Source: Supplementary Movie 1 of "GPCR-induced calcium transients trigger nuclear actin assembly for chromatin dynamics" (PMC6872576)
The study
The authors use live confocal imaging of cultured mouse NIH3T3 fibroblasts to ask whether and how signals from outside the cell, including calcium signalling, affect actin in the nucleus.

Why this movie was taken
It tests a drug that raises intracellular calcium directly, the calcium ionophore A23187 (750 nM), added at time zero. The cells stably express nAC-GFP (gray), an anti-actin nanobody (actin chromobody) carrying a nuclear localization sequence, which reports actin in the nucleus. They were also transfected with AC-mCherry-NES (red), the actin chromobody with a nuclear export signal, which reports actin in the cytoplasm. Three panels show the same field: left, gray channel; middle, red channel; right, the two merged. Brightness of each probe differs between cells. One frame every 4 s; the printed clock (min:s) runs from 00:00 to 03:56. Scale bar 10 µm.

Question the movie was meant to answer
Does the distribution of either actin probe, in the nucleus or in the cytoplasm, change after the ionophore is added, and if so how, when and for how long?

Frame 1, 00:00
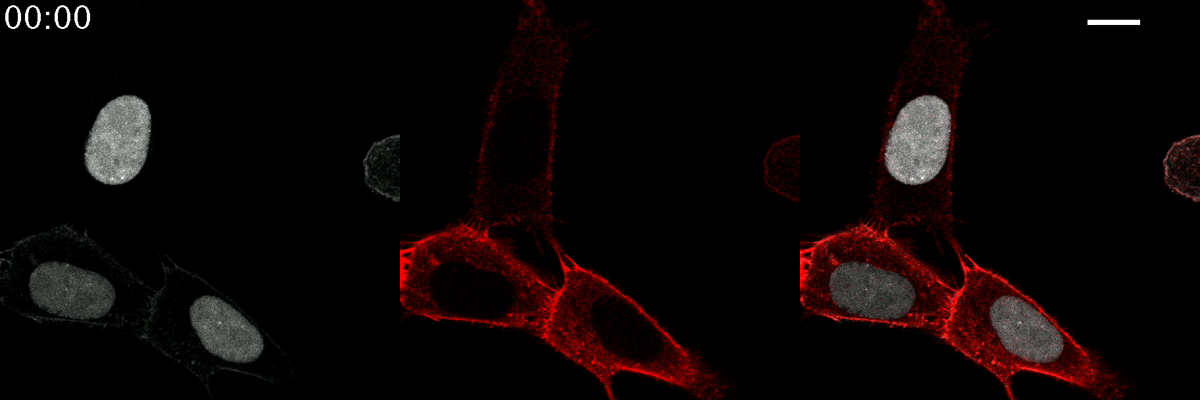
These fibroblasts keep actin in two connected pools: monomers pass between cytoplasm and nucleus through nuclear pores (in other work, importin-9 carries actin in, with cofilin's part now disputed [PMC12860355], and exportin-6 with profilin carries it out), and each compartment can assemble filaments under its own regulators. A23187 carries Ca2+ across membranes, bypassing receptors, so the experiment asks whether a rise in calcium alone is enough to reorganise either pool. Calcium could act through calmodulin, formins such as INF2, or severing proteins such as gelsolin; this movie cannot tell these apart, and calcium itself is not imaged.

At the moment of addition, the cells look like resting, adherent fibroblasts. The nuclear chromobody fills the three nuclei in a diffuse, finely grained pattern with no filaments, which suggests mostly monomeric actin or short filaments, along with unbound probe. A few small bright dots, one near the middle of the lower left nucleus and others near the lower pole of the upper one, are probably actin assemblies that exist before any response. AC-mCherry-NES is kept out of the nuclei and marks the cortex, the edge bundles, the thin protrusions and the junction between the two lower cells, where F-actin is dense. Faint nAC-GFP along those same edges is probably probe that has not been imported and has bound cortical actin. The upper cell expresses little cytoplasmic probe, so each cell must be compared with itself. A rounded cell at the field's edge carries both probes at its rim and shows no clear nucleus.

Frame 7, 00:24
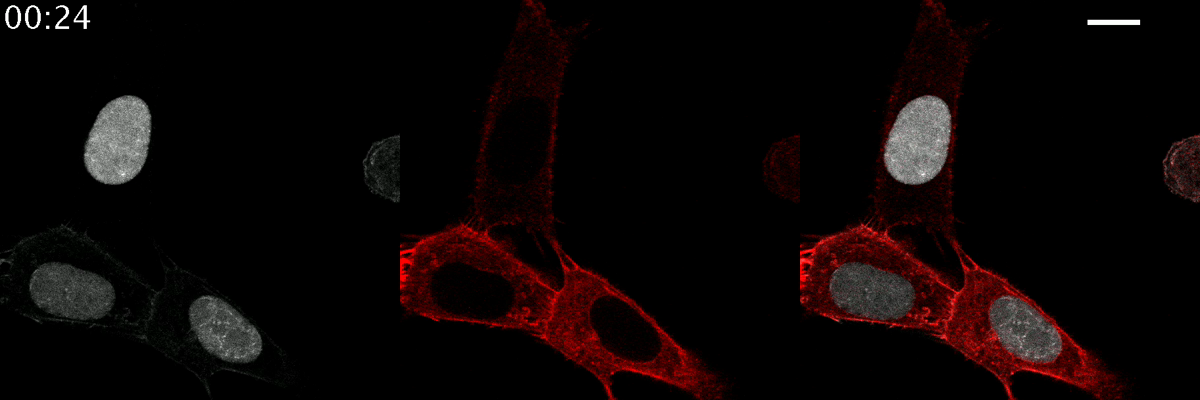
The lower right fibroblast responds first, and it reorganises both actin pools almost together. Its cytoplasm moves slightly ahead: AC-mCherry-NES starts to outline the nucleus at about 00:16 to 00:20. Its nucleus stays finely grained for about 16 s; at 00:20 faint strands emerge, and by 00:24 bright dots and short, branching threads run through it, leaving darker patches that are probably nucleoli. nAC-GFP has gathered onto these structures, most simply because actin is polymerising there. Such speed suggests assembly from monomers already in the nucleus, although probe binding to pre-existing filaments cannot be excluded.

Over the same 4 to 8 s, AC-mCherry-NES thins along the junction this cell shares with its neighbour, losing almost half of the drop it will show by 00:24, and rises through this cell's cytoplasm, notably beside the nucleus. In other cells, calcium-activated INF2 drives a similar shift of actin from cortex to ER (PMC5140269); that is a plausible mechanism here.

The others are only just starting: by 00:24 the lower left nucleus gains a faint nAC-GFP line at one pole, and the rounded cell a faint arc beneath its rim. The lag probably reflects when calcium rises in each cell. Small actin curls in the lower left cell, visible by about 00:16, may be ordinary ruffling or vesicle actin.

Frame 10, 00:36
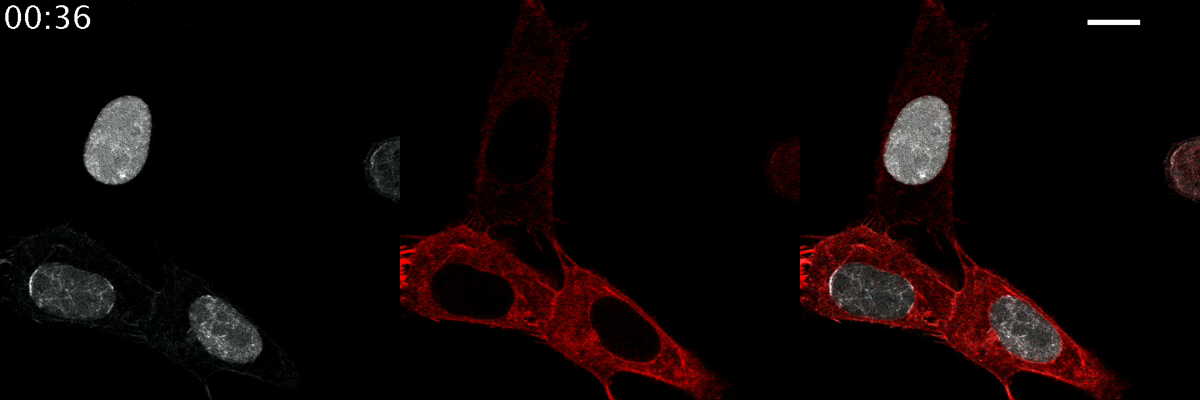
The neighbours now follow, so the nuclear response is shared by all three fibroblasts and only its onset differs. In the lower left cell, the nAC-GFP rim seen faintly at 00:24 is clear at 00:28, when the first faint threads join it; by 00:36 branching filaments cross a darker nucleoplasm and the rim marks both nuclear poles. AC-mCherry-NES shows no equally bright rim there, which favours actin on the inner face of the envelope, though light microscopy cannot exclude the outer face. The rim's lead of about one frame fits assembly starting at the envelope; in other work on these cells, calcium-triggered filaments appear to emanate from the inner nuclear membrane, where INF2 is also found (PMC11549082). The upper nucleus forms short strands from about 00:32, harder to see above its bright diffuse probe.

The coupled cytoplasmic shift is repeated. The lower left cell loses cortical and junctional AC-mCherry-NES as its cytoplasmic signal rises and its actin curls fade, and by 00:36 a new thin bundle forms between its nucleus and upper margin. The upper cell's probe is dim, but a fine perinuclear outline emerges from about 00:24 to 00:36. The rounded cell loses its cortical rim while both probes gather on an arc deeper inside. The lower right nucleus keeps its network, so the filaments there have lasted at least 12 s.

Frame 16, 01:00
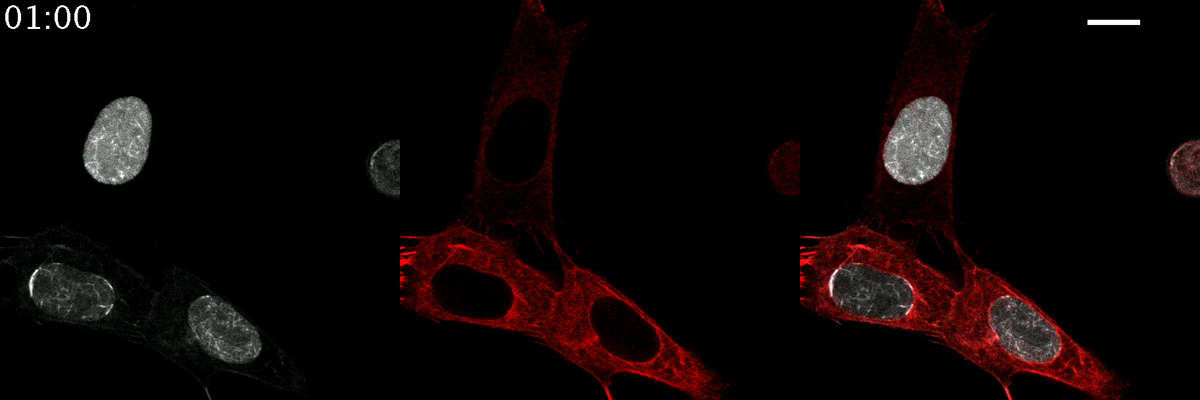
All three nuclei now hold well-developed actin networks, and all three cells have built a perinuclear shell of cytoplasmic actin. In the upper nucleus, assembly is still building: the short strands become clear, curved threads by about 00:48 and are sharper still at 01:00, despite its bright unbound probe. The lower left nucleus is near its maximum from about 00:48; its threads change shape and position from frame to frame, so the network is being remodelled or moving through the focal plane. Its nAC-GFP rim thickens at both poles while signal in the nuclear interior falls by about a quarter and the nuclear total falls by less than a tenth, as expected if filaments at the envelope take up free probe. The lower right nucleus, the first to respond, still holds its full network.

In the cytoplasm, AC-mCherry-NES outlines the lower right nucleus clearly, the lower left one more patchily, and the dim upper one finely. At the lower left nucleus the nAC-GFP rim lies a few tenths of a micrometre inside the edge of the AC-mCherry-NES signal, which keeps the inner face of the envelope the likelier site. The junction between the lower cells blurs further, so cortical actin has not recovered. Edge bundles persist in the lower left cell and the new bundle above its nucleus strengthens, so the loss is selective and accompanied by fresh assembly.

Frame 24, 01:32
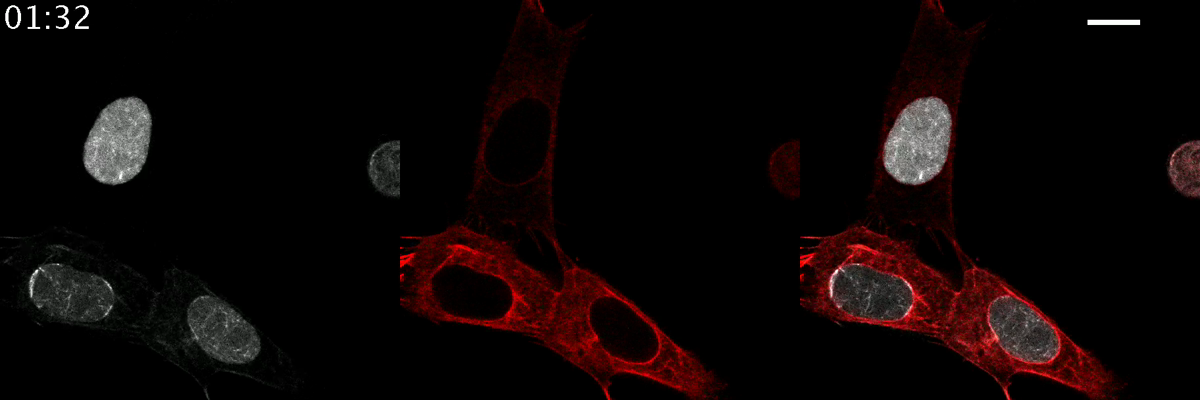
The nuclear filaments have started to come apart, while actin around the nuclear envelope keeps building. In the lower left nucleus the branching threads give way to a few longer, straighter ones near 01:16 to 01:20, some still clear at 01:32. The lower right nucleus becomes smoother but still holds threads and bright dots, and the upper nucleus loses many of its curved threads, keeping bright pieces near its lower pole. Each nucleus still shows more than half of its peak filament contrast. Loss in all three makes net disassembly likelier than focal drift, perhaps by severing and depolymerisation as calcium falls, though calcium is not measured.

The cytoplasmic pool is out of step: the AC-mCherry-NES rings around both lower nuclei go on brightening, consistent with continued perinuclear assembly, and the junction is at its faintest. With a clear ring now to compare, the nAC-GFP rim of the lower left nucleus lies about 0.4 to 0.6 µm inside it, around the nucleus and not just on one flank. That favours actin on the nuclear side of the envelope, although the separation is near the optical limit and a tilted envelope could contribute.

The lower right nucleus has lost about 30% of its mean nAC-GFP while this cell's cytoplasmic nAC-GFP has risen, as its neighbours' nuclear totals stay nearly constant. Net escape of probe from that nucleus is a plausible cause; a focal shift is the main alternative.

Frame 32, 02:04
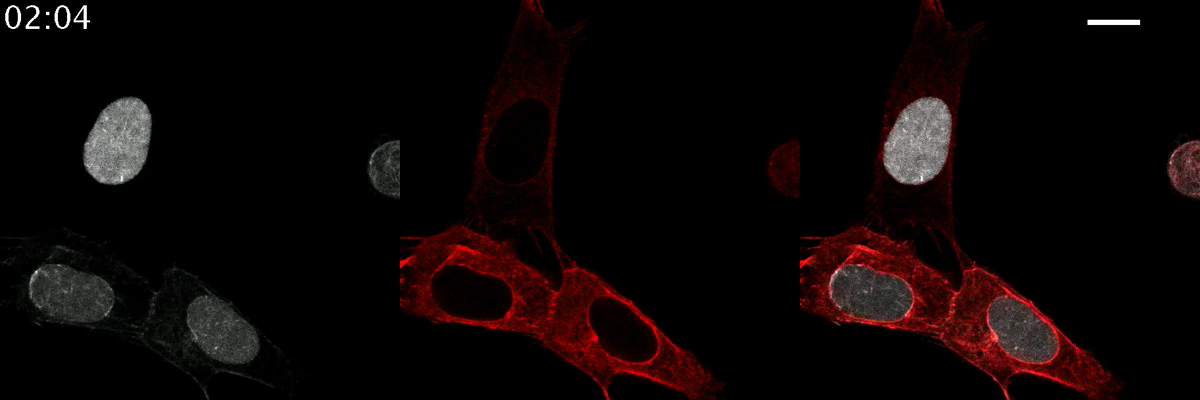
Both actin pools are now heading back toward their resting state, the nucleus ahead of the cytoplasm. All three nuclei pass half of their peak filament contrast at nearly the same time, about 01:40 to 01:48, although their filaments started 8 to 12 s apart; the cells therefore share the timing of disassembly more closely than that of assembly. The upper nucleus is first to look diffuse, by about 02:00, apart from a bright piece near its lower pole. The lower left nucleus holds branching threads until about 01:44; they shorten from 01:48, and by 02:04 its nAC-GFP is mostly finely grained and its interior is brightening again, as expected if filaments depolymerise and release probe into the nucleoplasm. Its rim thins more slowly, so envelope-associated actin seems to turn over more slowly. The lower right nucleus keeps scattered dots and a short bright stretch at its envelope.

The lower cells are starting to rebuild their cortex: at about 01:56 AC-mCherry-NES returns to their junction as a row of patches, which persist to 02:04. The lower right cell's perinuclear ring is at its brightest at this moment, so cortical recovery does not require its loss. Falling calcium probably permits these reversals, although A23187 presumably remains present.

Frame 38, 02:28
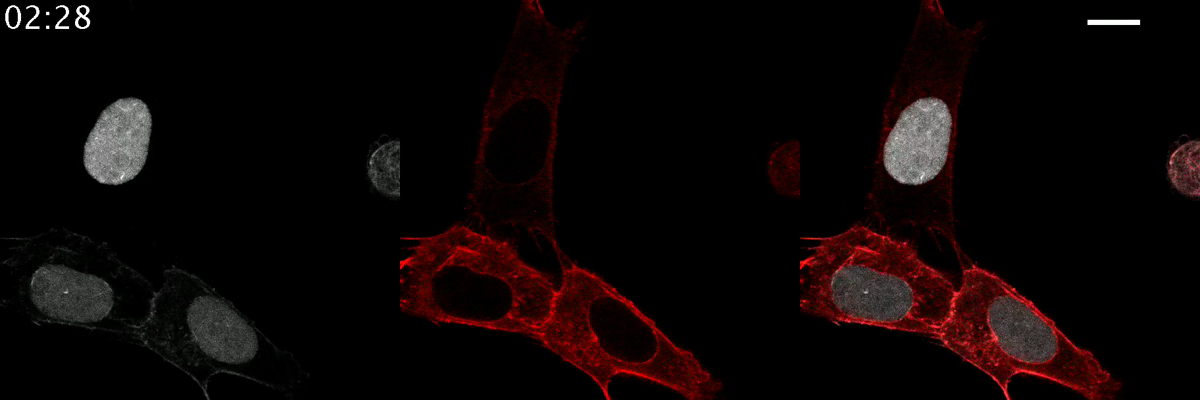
The fibroblasts are now beginning to dismantle actin around their nuclei while strengthening the cortex, so the cytoplasmic shift is reversing. In the lower right cell, the AC-mCherry-NES ring stays strong until about 02:12, then thins steadily; at 02:28 roughly half of its gain remains. Over the same interval the junction between the lower cells becomes a brighter, more continuous line, regaining more than half of what it lost, and their margins sharpen. This opposite timing fits perinuclear filaments depolymerising and returning monomers to cortical assembly, although movement of probe between filament sites would look similar. nAC-GFP also becomes clearer along the junction and edges, so both probes support cortical recovery. The bundle above the lower left nucleus weakens too.

The lower left nucleus sheds nearly all of its threads by about 02:20, and its nAC-GFP rim fades to faint traces by 02:28, well before the cytoplasmic ring has gone; this difference again suggests that rim and ring are separate actin structures. A bright dot near its middle stays where a dot was already seen at 00:00, and so does the piece near the upper nucleus's lower pole, so both are probably stable assemblies that predate the response. Otherwise nuclear actin looks diffuse again.

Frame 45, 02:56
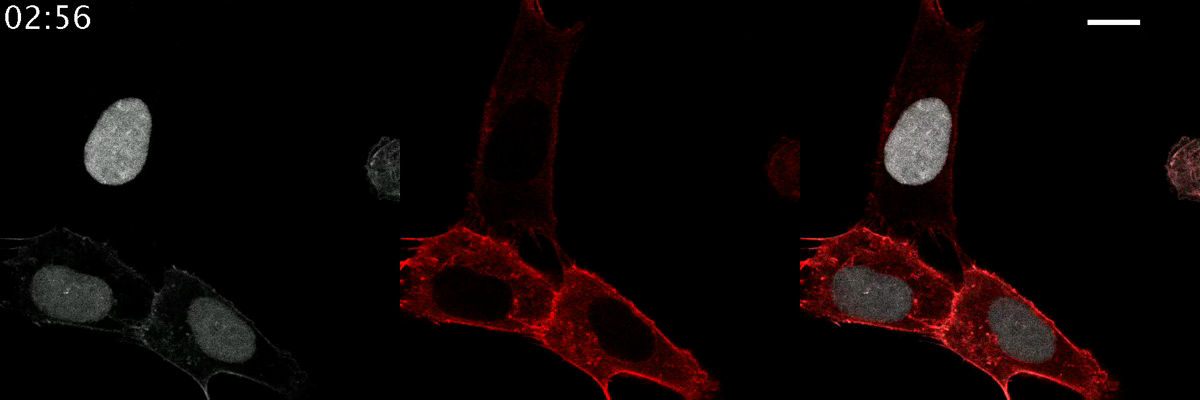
The fibroblasts are completing the reversal: the perinuclear actin is nearly gone, while the cortex is re-established. In all three cells the AC-mCherry-NES rings pass half of their peak gain at about 02:32 to 02:36 and are mostly lost by 02:48, so this step is as synchronous between cells as nuclear disassembly was, but follows it by about 50 s. The junction and margins are bright and crisp against a darker cytoplasm, consistent with actin being rebuilt into cortical filaments, and the bundle above the lower left nucleus has nearly gone. Small AC-mCherry-NES spots and short curls are more distinct in the lower cells, probably vesicle-associated actin or dorsal ruffles resuming as the diffuse cytoplasmic signal falls.

The nuclei look almost as they did before the response in texture. A faint short thread near one pole of the lower left nucleus is visible until about 02:40, the last of its network there. The upper nucleus's bright piece weakens and is hard to find by 02:56, through disassembly or movement out of focus. The lower left nucleus keeps its central dot, now a short rod, so an assembly present before the response seems to have grown. The lower right nucleus stays about 30% dimmer in nAC-GFP than at the start, so its probe, unlike its texture, has not recovered.

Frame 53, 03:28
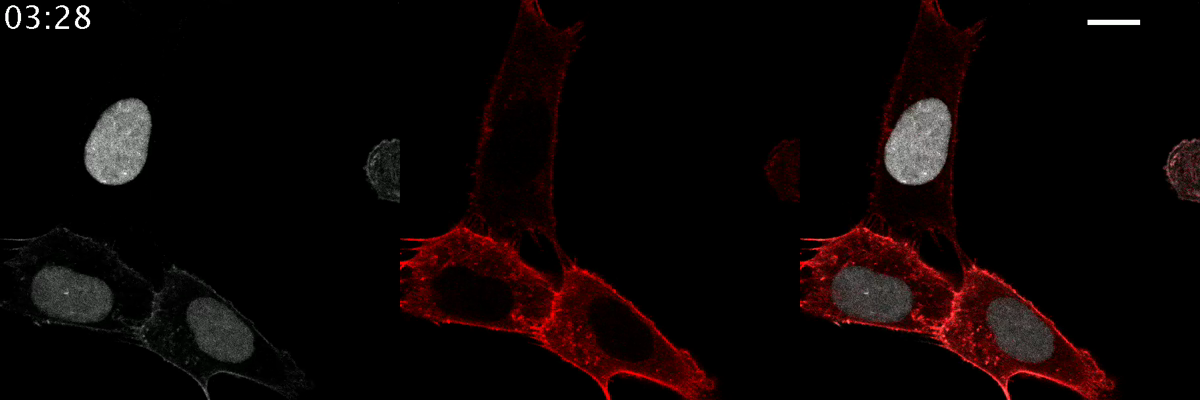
The fibroblasts have settled into a largely recovered state, with no second full wave of actin assembly. In the two lower cells AC-mCherry-NES stays concentrated at the junction, margins and protrusions, while small cytoplasmic spots keep changing, probably ordinary vesicle or ruffle turnover. The perinuclear outlines do not return. The rounded cell has also regained a cortical rim of both probes, so its shift inward was reversible too. If A23187 is still present, this argues for a self-limiting response: calcium may have been pumped back down, or the actin regulators may have desensitised. The movie cannot separate these.

The nuclei remain mostly diffuse, but two show a brief, weak flicker of structure. From about 03:04 to 03:20 the upper nucleus holds a few short bright pieces in its middle and toward its upper pole, and over much the same time faint threads appear beside the short rod of the lower left nucleus; both are far weaker than the early network. Small local reassembly, perhaps after a minor calcium rise, or a slight focal shift would explain them. The lower left nucleus keeps its rod. The bright piece near the upper nucleus's lower pole reappears at 03:08 and from 03:24 to 03:32, close to where it lay from the start, so it probably persists and moves through the focal plane.

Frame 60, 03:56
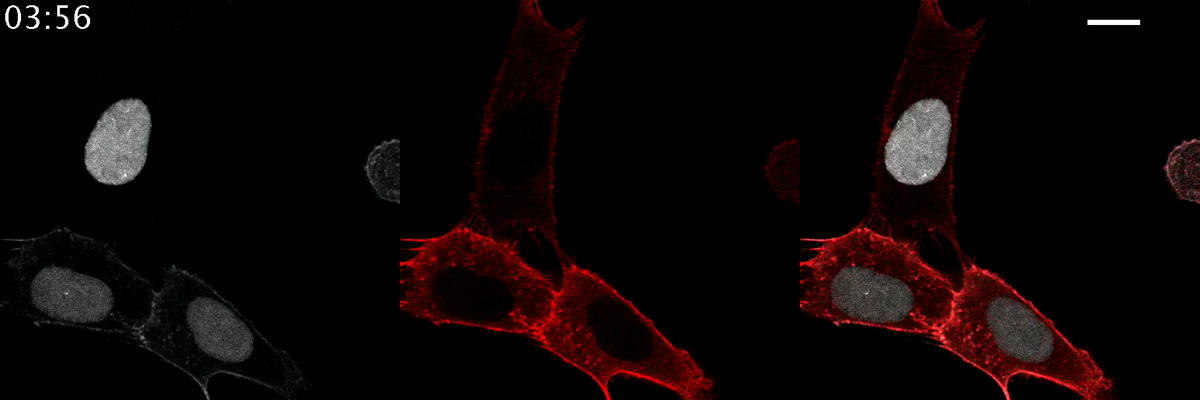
The fibroblasts hold the recovered state to the end, with no new wave of actin assembly in either compartment. AC-mCherry-NES stays at the junction, margins and protrusions of the lower cells, no perinuclear ring returns, and only the small cytoplasmic spots and curls keep turning over. The lower left nucleus keeps its short rod, and one or other of two bright pieces near the upper nucleus's lower pole is visible through most of the interval. Both nuclei had a dot at about the same place at 00:00, which favours persistent structures over repeated reassembly. The lower right nucleus remains dimmer than at the start.

So both pools respond, essentially once and reversibly. Nuclear filaments appear at about 20 to 32 s, fall by half near 01:40 and are largely gone by two minutes in the upper nucleus and about 02:20 in the lower two. In the cytoplasm, cortical thinning and perinuclear assembly begin almost together with them but last longer: the perinuclear rings fall by half near 02:32, as the junction regains half of its loss at about 02:28. The cytoplasmic shift and its reversal thus look like one coupled process, whereas the nucleus ends its response on a separate schedule. A calcium rise is the likely trigger, but the movie shows neither calcium nor an untreated control.

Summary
Fibroblasts divide actin between a nuclear and a cytoplasmic pool, and after A23187 both reorganise once and then recover. At 00:00 nuclear actin is diffuse, while cytoplasmic F-actin is concentrated at the cortex, edge bundles and cell junction. The lower right nucleus forms threads from about 00:20, the lower left from 00:28 and the upper from 00:32. Perinuclear AC-mCherry-NES starts to rise at about 00:16 to 00:24, as cortical and junctional signal thins, and keeps building until about 01:24 in the upper cell and 02:00 in the lower ones; a rounded cell also shifts both probes inward from its rim. Nuclear threads fall by half near 01:40 in all three cells and are largely gone by 02:00 (upper) to 02:20 (lower). The junction re-forms from about 01:56, and the rings fall by half near 02:32. No second full wave follows before 03:56. The speed favours polymerisation of actin already in each compartment, then net disassembly as calcium falls. Neither calcium nor regulators are imaged here, but the study's companion movies help: INF2-knockout cells given the same ionophore dose show no evident nuclear networks, whereas many control nuclei do, and with thapsigargin the calcium signal rises before nuclear actin and falls with it. INF2 is therefore a well-supported driver.

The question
Yes, both distributions change, transiently. Nuclear actin goes from diffuse (00:00) to filaments (all three cells by 00:36), with a bright rim chiefly in the lower left nucleus, is nearly diffuse by about 02:20, and remains so at 03:56 apart from small dots that were mostly present at the start and a weak flicker around 03:04 to 03:20. Cytoplasmic actin shifts from cortex towards the cell interior from about 00:16 to 00:24, shows perinuclear rings by 00:36 that are strongest around 01:24 to 02:04, and is largely restored by 02:56 to 03:08. The upper cell shows the same ring despite its dim probe. One change does not reverse: the lower right nucleus ends about 30% dimmer in nAC-GFP, perhaps because probe escaped to the cytoplasm. The movie clearly answers how, when and for how long in these cells. Alone it only partly establishes cause: there is no vehicle control, calcium readout or pre-addition sequence, and just three clear nuclei.

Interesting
First, the nucleus recovers about 50 s before the perinuclear cytoplasm in all three cells, while ring loss and cortical recovery go together. The timing is clear; that nucleus and cytoplasm control disassembly separately is a guess. Image calcium in both compartments alongside both probes, then deplete cofilin or confine inhibitors to the nucleus.

Second, the cells start 8 to 12 s apart, yet their nuclear filaments decline almost together, so the first to respond does not finish first. Calcium may rise at different times but fall together, or cells may differ in threshold. The order is clear, the reason unknown. Calcium imaging in many cells would separate these.

Third, the lower left nucleus builds a strong nAC-GFP rim at its poles, which appears about one frame before its threads and halves about 15 s after them. It lies about 0.4 to 0.6 µm inside the AC-mCherry-NES ring, so I think it is on the nuclear side of the envelope, with moderate confidence. In later work on these cells, calcium-triggered nuclear actin needed SUN2, which associates with INF2 at the envelope, but not the LINC complex (PMC11549082). Super-resolution imaging with lamin, and SUN2 depletion, could test whether the rim is that assembly site.

